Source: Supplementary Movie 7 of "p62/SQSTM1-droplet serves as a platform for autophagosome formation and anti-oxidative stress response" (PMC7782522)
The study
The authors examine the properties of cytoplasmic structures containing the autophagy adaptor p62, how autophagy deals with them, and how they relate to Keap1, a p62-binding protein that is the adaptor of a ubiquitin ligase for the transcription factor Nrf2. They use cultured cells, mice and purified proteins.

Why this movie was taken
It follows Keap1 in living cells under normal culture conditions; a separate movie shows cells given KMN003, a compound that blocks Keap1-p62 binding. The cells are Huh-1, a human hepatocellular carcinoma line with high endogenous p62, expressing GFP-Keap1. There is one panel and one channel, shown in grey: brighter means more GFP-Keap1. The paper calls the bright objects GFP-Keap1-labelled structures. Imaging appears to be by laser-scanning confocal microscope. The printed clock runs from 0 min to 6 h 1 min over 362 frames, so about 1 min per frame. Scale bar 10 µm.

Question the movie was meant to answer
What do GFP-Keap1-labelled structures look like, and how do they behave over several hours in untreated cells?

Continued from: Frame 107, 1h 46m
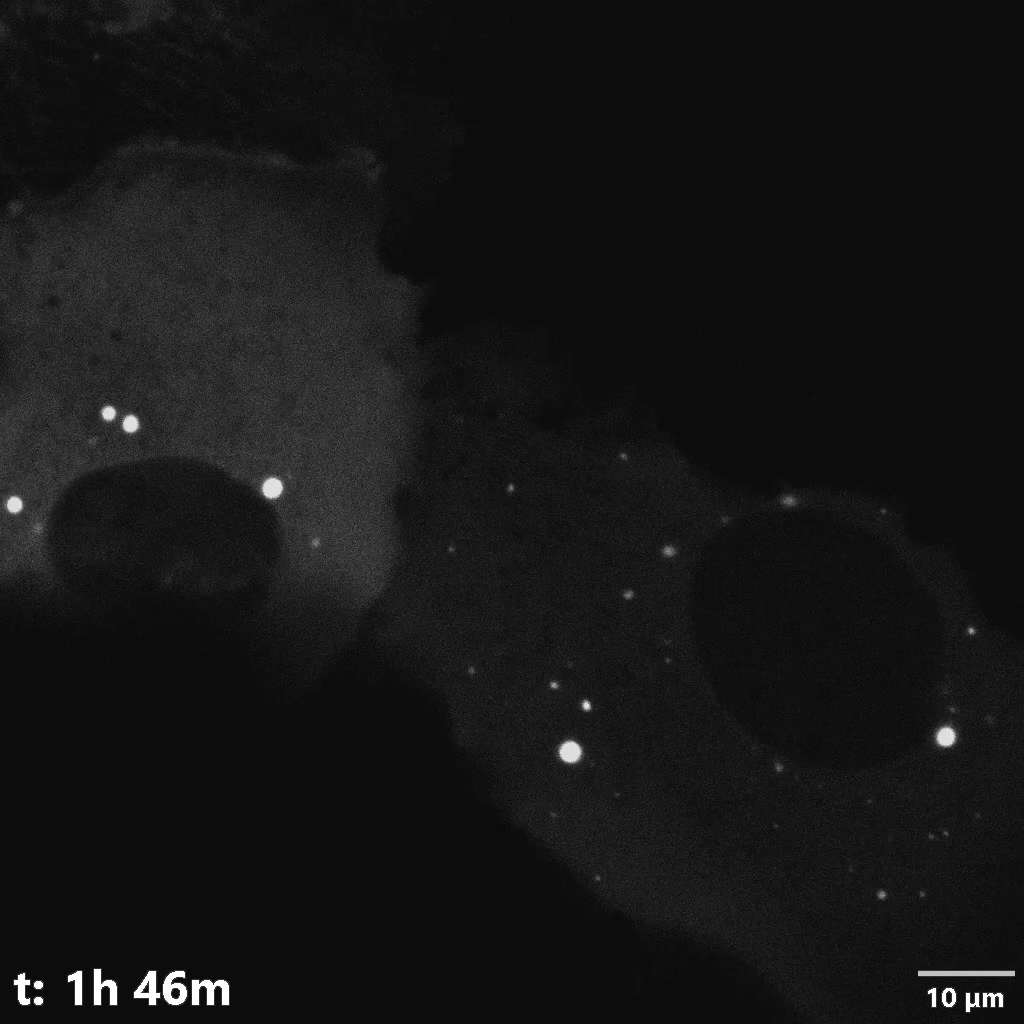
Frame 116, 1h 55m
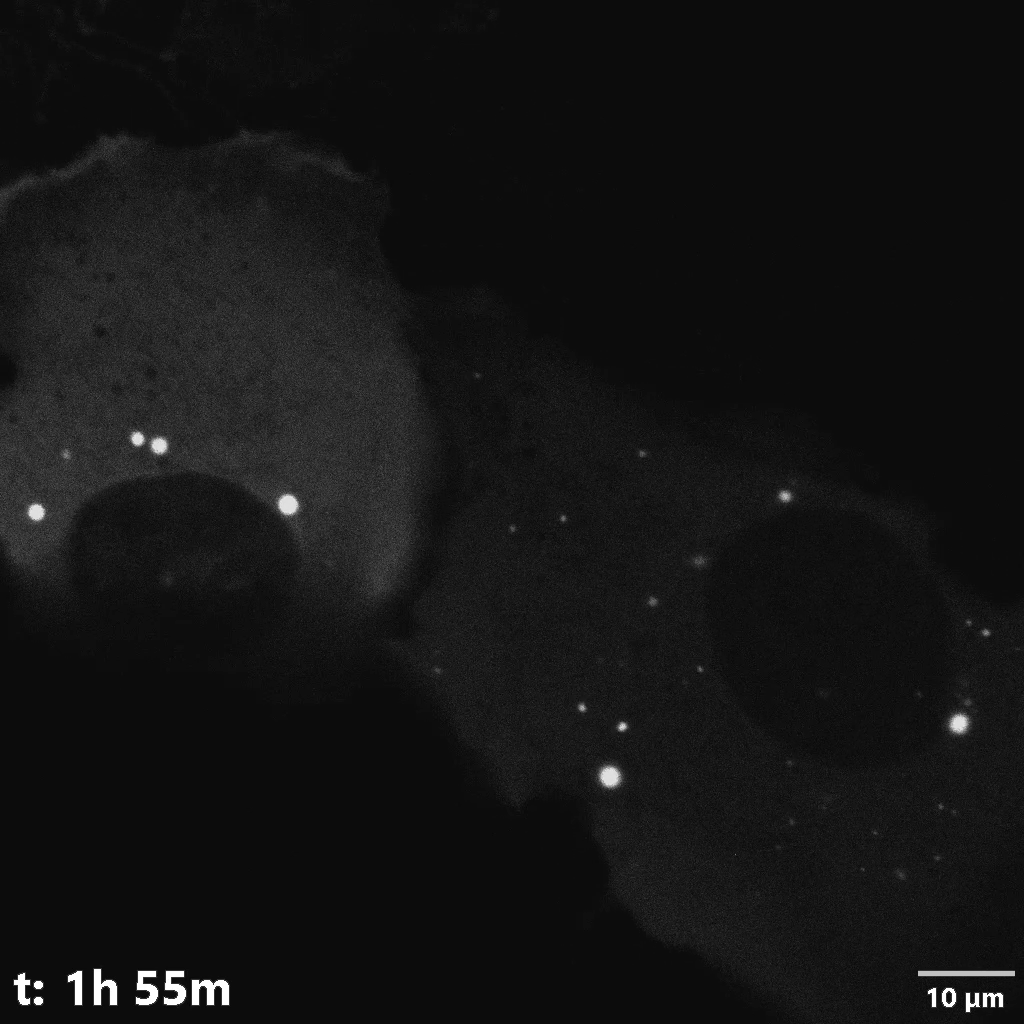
The cells' own reshaping now moves the large bodies more than the bodies change themselves. Part of the dimmer cell's margin beside its largest body pulls back, leaving a notch, and that body travels nearly 5 µm away from the neighbouring cell while its nucleus shifts only about 1.5 µm; its distance from the nucleus hardly changes, so it slides past the nucleus rather than toward it. Two small neighbours head the same way, so retracting cortex and flowing cytoplasm probably carry all three. The largest stays round, about 2.2 µm wide, so carriage alone need not deform or divide it. The small pair also moves independently: they separate to about 7 µm by 1h 50m, close to 3 µm at 1h 54m, then part again without fusing.

In the Keap1-rich cell, the upper margin becomes a ruffled arc. Its four large bodies and nucleus shift together, and the close pair stays about 2.3 µm apart. A small body seen over the nucleus from 1h 48m apparently leaves its outline by 1h 54m, supporting passage above or below it. No large body is cleared.

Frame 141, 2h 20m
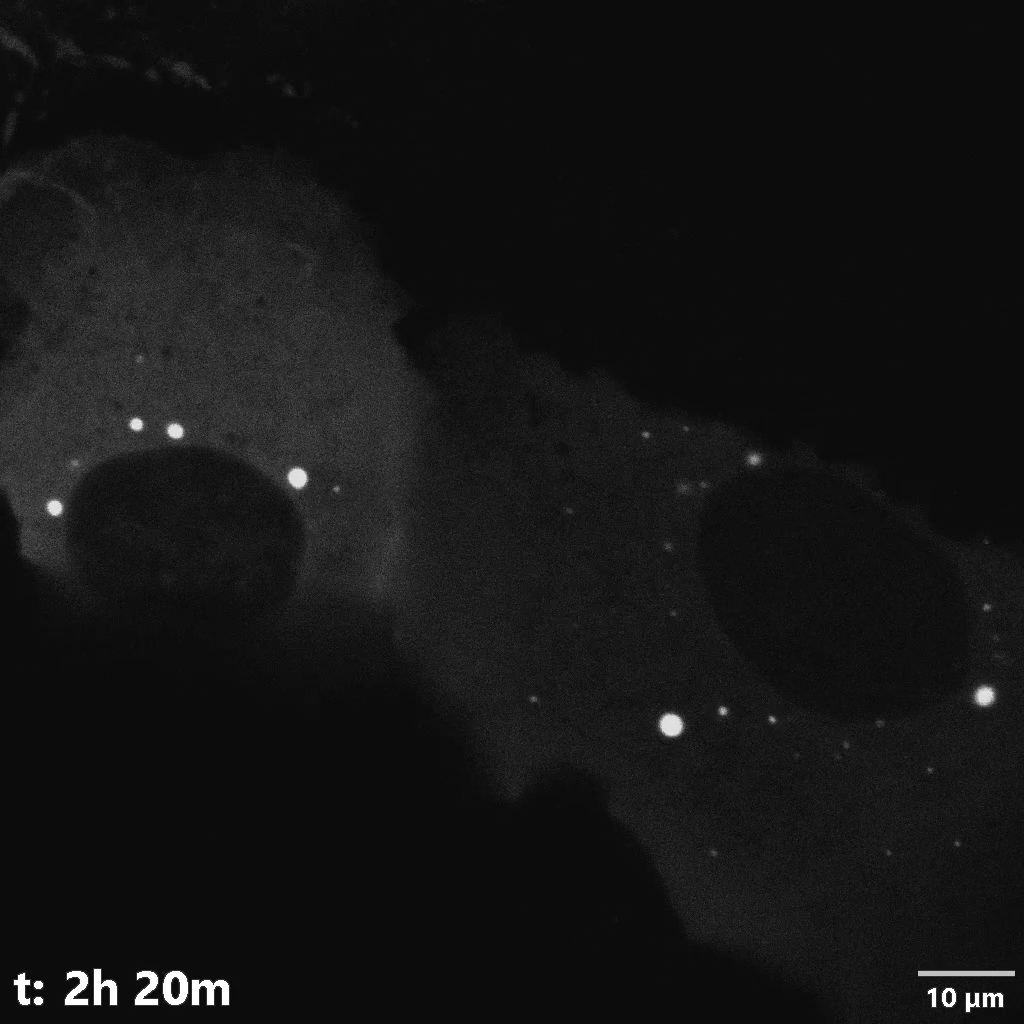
The small bodies in the dimmer cell give further evidence of joining, while the largest body again fails to absorb a neighbour beside it. The small pair, 4.6 µm apart at the start, converges by 1h 59m and touches beside the largest body at 2h 3m. By 2h 8m it is one slightly elongated body, consistent with fusion, although overlap in depth remains possible. The second small body seen near it at 2h 20m probably came separately from the nuclear edge, where a similar one is visible from 2h 8m. The merged body stays about 2.4–2.8 µm from the large one, centre to centre, until 2h 12m, then leaves to 5.6 µm; true contact probably never occurred.

The largest body travels about 8 µm, roughly twice as far as its nucleus, so local transport or flow adds to whole-cell movement. In the Keap1-rich cell, the close pair parts to 4 µm, and all four large bodies persist. The dark gap between the cells closes as their margins spread or overlap.

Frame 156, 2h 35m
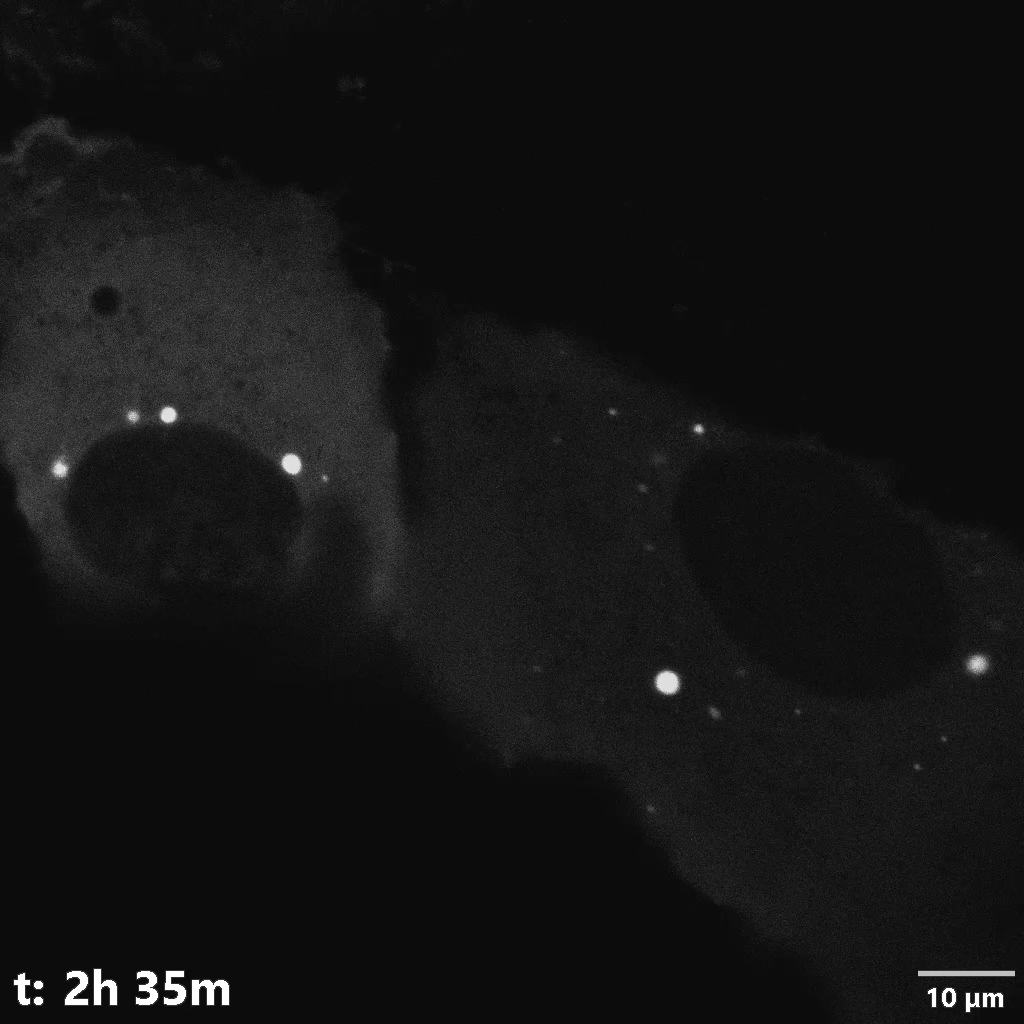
The Keap1-rich cell now appears to be drinking in medium while its bodies persist. A Keap1-free compartment is elongated near its ruffled margin at 2h 25m, becomes round by 2h 28m, and travels about 7 µm inward by 2h 35m, tightening from about 3.8 to 3.1 µm across. This sequence fits a macropinosome, formed when actin-driven ruffles close over fluid, although without a membrane or fluid marker another vacuole or a lipid droplet remains possible. A larger, blurred Keap1-poor region beside the nucleus could be a vacuole or a local thinning of the cell.

On the side of this nucleus away from the neighbour, a small body meets a large one at 2h 29m; from 2h 30m it is no longer separate, and the large body carries a cap and becomes egg-shaped. That fits fusion with slow rounding, although overlap in depth is possible. The close pair approaches to under 3 µm, then parts to about 3.7 µm without fusing; one dims, through defocus or loss of material. The gap between the two cells reopens as this cell's margin draws back, so the earlier closure was reversible.

In the dimmer cell, the largest body stays round at about 2.4–2.5 µm and travels inward with the nucleus. A body at the upper nuclear edge stretches briefly at 2h 30m, then looks compact again.

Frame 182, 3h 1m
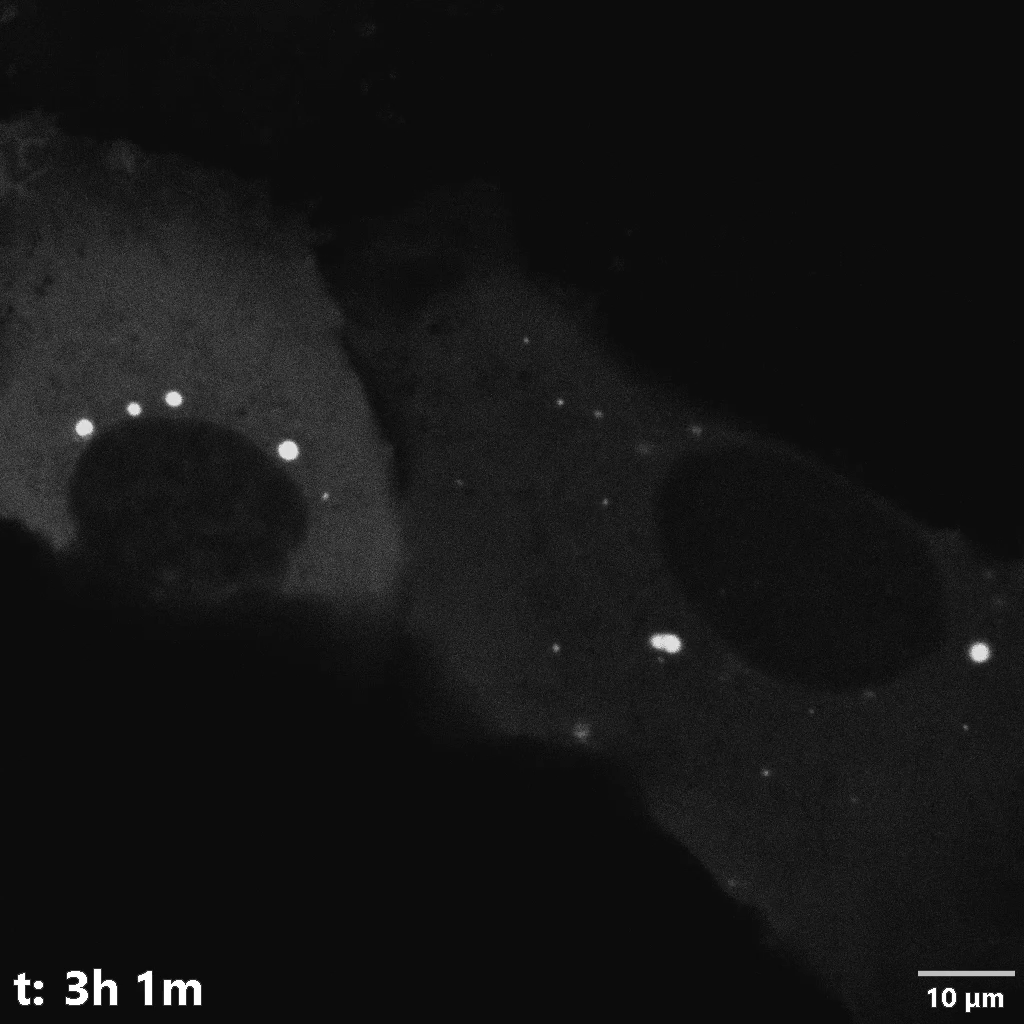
The largest body in the dimmer cell is pulled out of shape after staying round for more than an hour. It is still smooth and about 2.4 µm wide at 2h 52m, irregular with small lobes by 2h 56m, and at 3h 1m a main lobe of about 2 µm adjoins a smaller one. No partner of that brightness is seen approaching, so stretching or incipient budding by motors or shear is likelier than fusion, though a partner could have arrived from another plane. The lobes have not separated, so whether it will divide is open. The body also moves about 4 µm toward the nucleus. That cell meanwhile spreads a thin lamella, starting by 2h 39m, past its neighbour's edge.

In the Keap1-rich cell, the capped body beyond the nucleus stays restless: it is drawn into a tail at 2h 41m–2h 44m, rounds up by 2h 46m, and shows faint material against it until about 2h 57m. The dimmed member of the close pair brightens again, favouring defocus over loss of material; the pair nears to about 2.6 µm, then parts to nearly 4 µm. The possible macropinosome shrinks steadily from about 3 to 1.5 µm by 2h 43m and is then lost from view, as expected if it exports ions and water as macrophage macropinosomes do (PMC9203271). A second Keap1-free compartment, over 3 µm wide, appears at the field edge from about 2h 41m. The Keap1-poor area beside the nucleus fills in, favouring temporary thinning over a stable vacuole.

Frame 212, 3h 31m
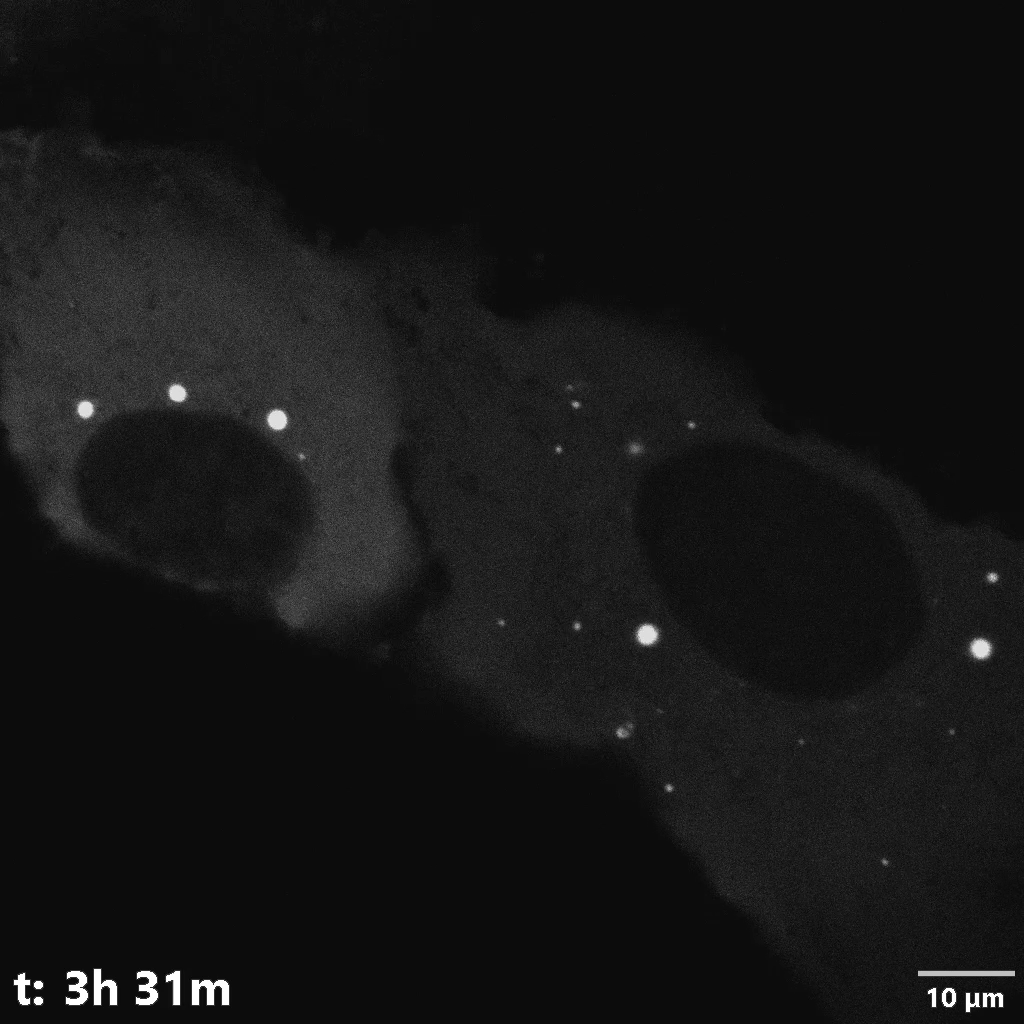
Two Keap1 bodies in the Keap1-rich cell now fuse, the clearest case so far and the first time this much-watched pair joins. They close from nearly 4 to 2.3 µm between centres by 3h 11m, form a dumbbell about 2.9 µm long at 3h 16m, and are one nearly round body by 3h 18m, staying so to 3h 31m. The product, roughly 2.0 µm wide, is the size expected if the volumes of the 1.65 and 1.5 µm parents were pooled, making overlap in depth unlikely. Rounding within about 2 min supports a liquid-like interior with surface tension. Their earlier near-misses therefore probably lacked true contact, or a surface barrier delayed mixing.

In the dimmer cell, the two-lobed body recovers: it is nearly round by 3h 5m and about 2.2 µm wide at 3h 31m, with no comparably bright fragment nearby, so the lobes recombined, whether by fusion or recoil from stretching.

The Keap1-rich cell spreads a cytoplasmic rim beneath its nucleus, while the neighbour's lamella retreats. The remaining large bodies persist, so falling numbers here reflect fusion, not clearance.

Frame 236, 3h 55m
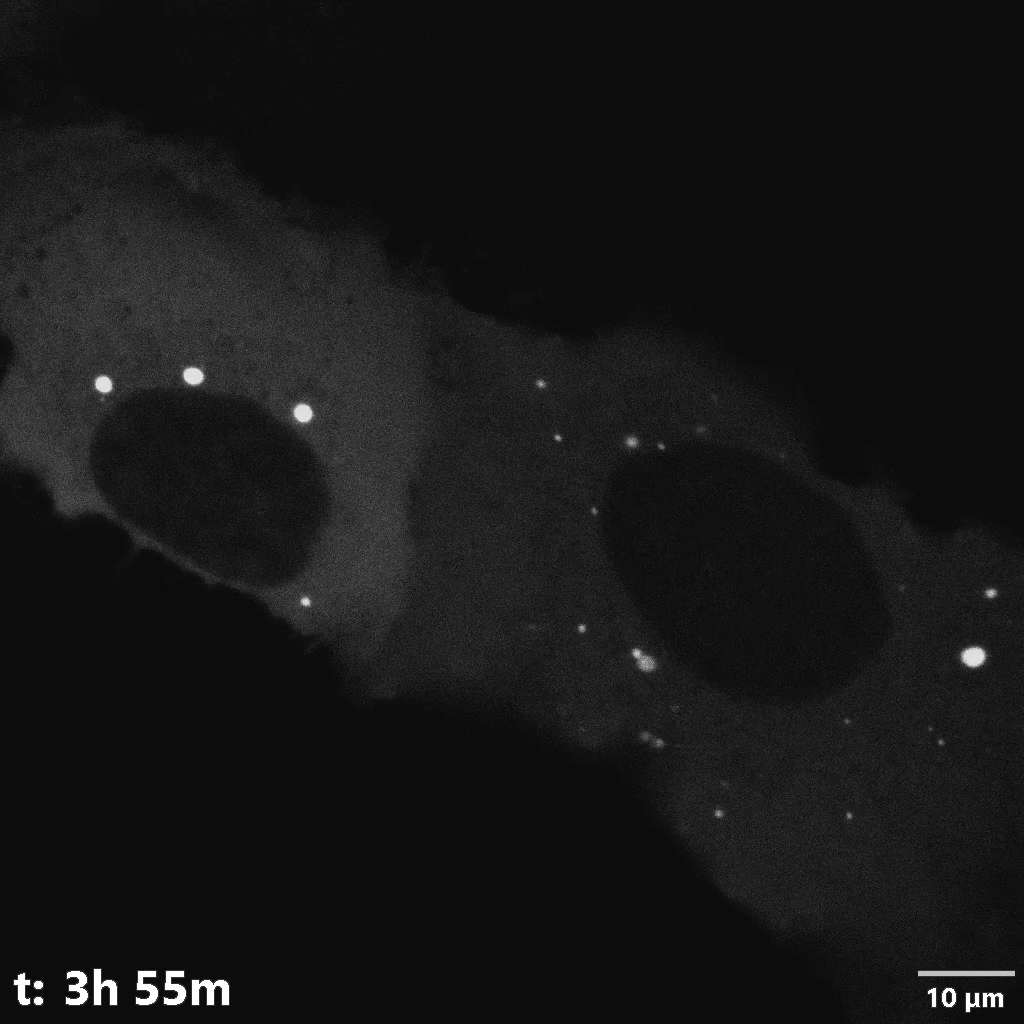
The largest body in the dimmer cell now shrinks, making it the strongest candidate for breakdown so far. It is still compact at 3h 35m, drawn out at 3h 41m, and sheds a small body by 3h 45m–3h 46m; between then and 3h 51m its width falls from about 1.9 to 1.3 µm. At 3h 55m a dim, uneven remnant under 2 µm wide adjoins a smaller, brighter body. This last dimming need not mean lost Keap1: as the peak falls, the outline broadens and the signal summed over the body does not drop, and the shed body had also dimmed and recovered, so movement in depth explains it best. The earlier shrinkage exceeds what one visible fragment could hold, so more material was shed out of plane, or the body is now cut off-centre. Autophagy could also be removing pieces, and lysosomal acid would quench GFP, but no autophagosome or lysosome marker can test this.

The body beyond this nucleus stays bright but becomes oval, so the change is local to one body rather than cell-wide. In the Keap1-rich cell, three large bodies persist. A small body appears at the lower nuclear edge by 3h 43m and brightens, through growth or entry into focus. The gap between the cells closes again.

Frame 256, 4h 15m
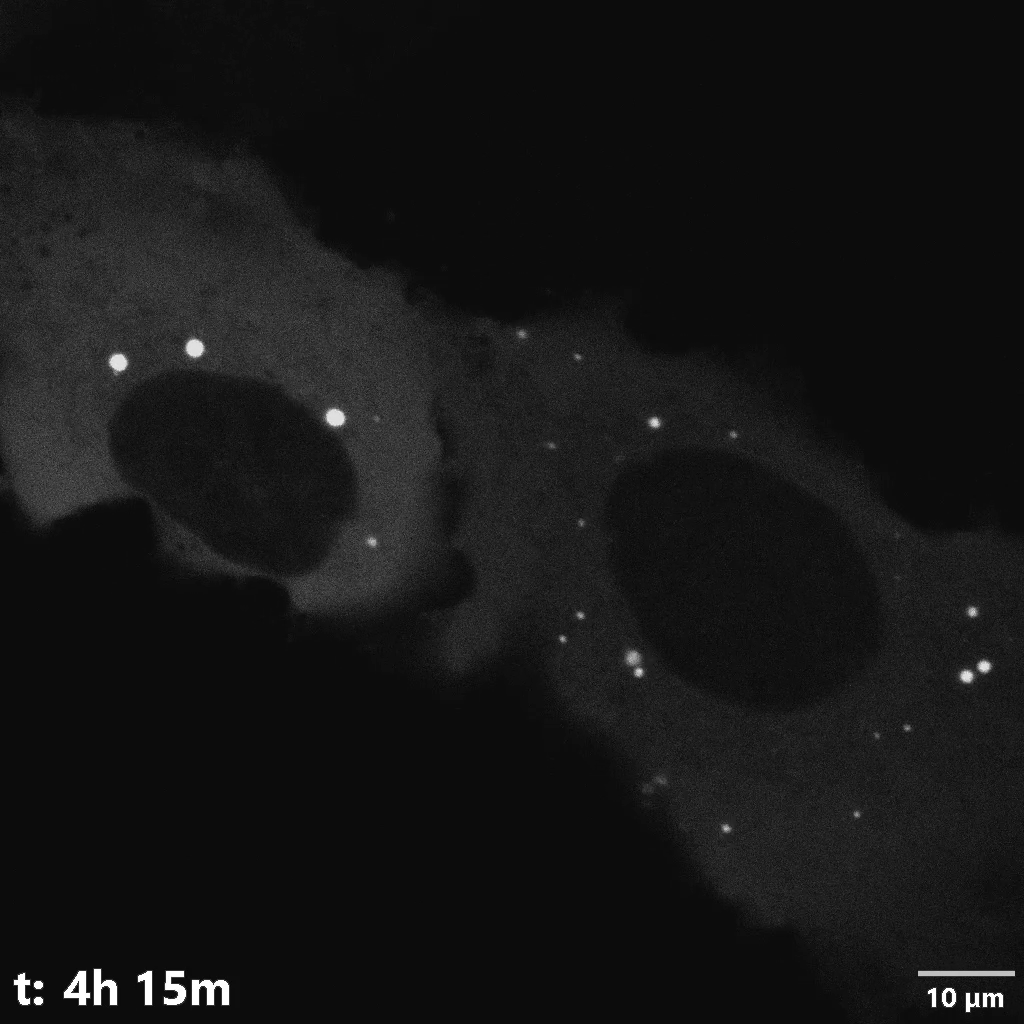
The body beyond the dimmer cell's nucleus now divides, so fragmentation is not confined to the shrinking body on the other side. It is single at 4h 5m, two-lobed at 4h 7m, and a touching pair from 4h 8m; by 4h 13m two round bodies lie apart, each about 1.3 µm wide and 2 µm between centres at 4h 15m. The third small body nearby was already present. The quick split and rounding fit a liquid-like droplet pulled apart by motors or shear, though no puller is visible. If spherical, the daughters hold roughly half the parent's volume or less, so other material may lie out of plane or have been lost.

The remnant on the near side does not disappear: it becomes rounder, about 1.4 µm wide, and partly regains brightness, with a small body still beside it. Complete clearance is therefore unproven, and some of its dimming was reversible, favouring a change in depth.

In the Keap1-rich cell, the three large bodies persist; the small lower one dims, then partly recovers, favouring defocus. The cell's margin withdraws, reopening the gap.

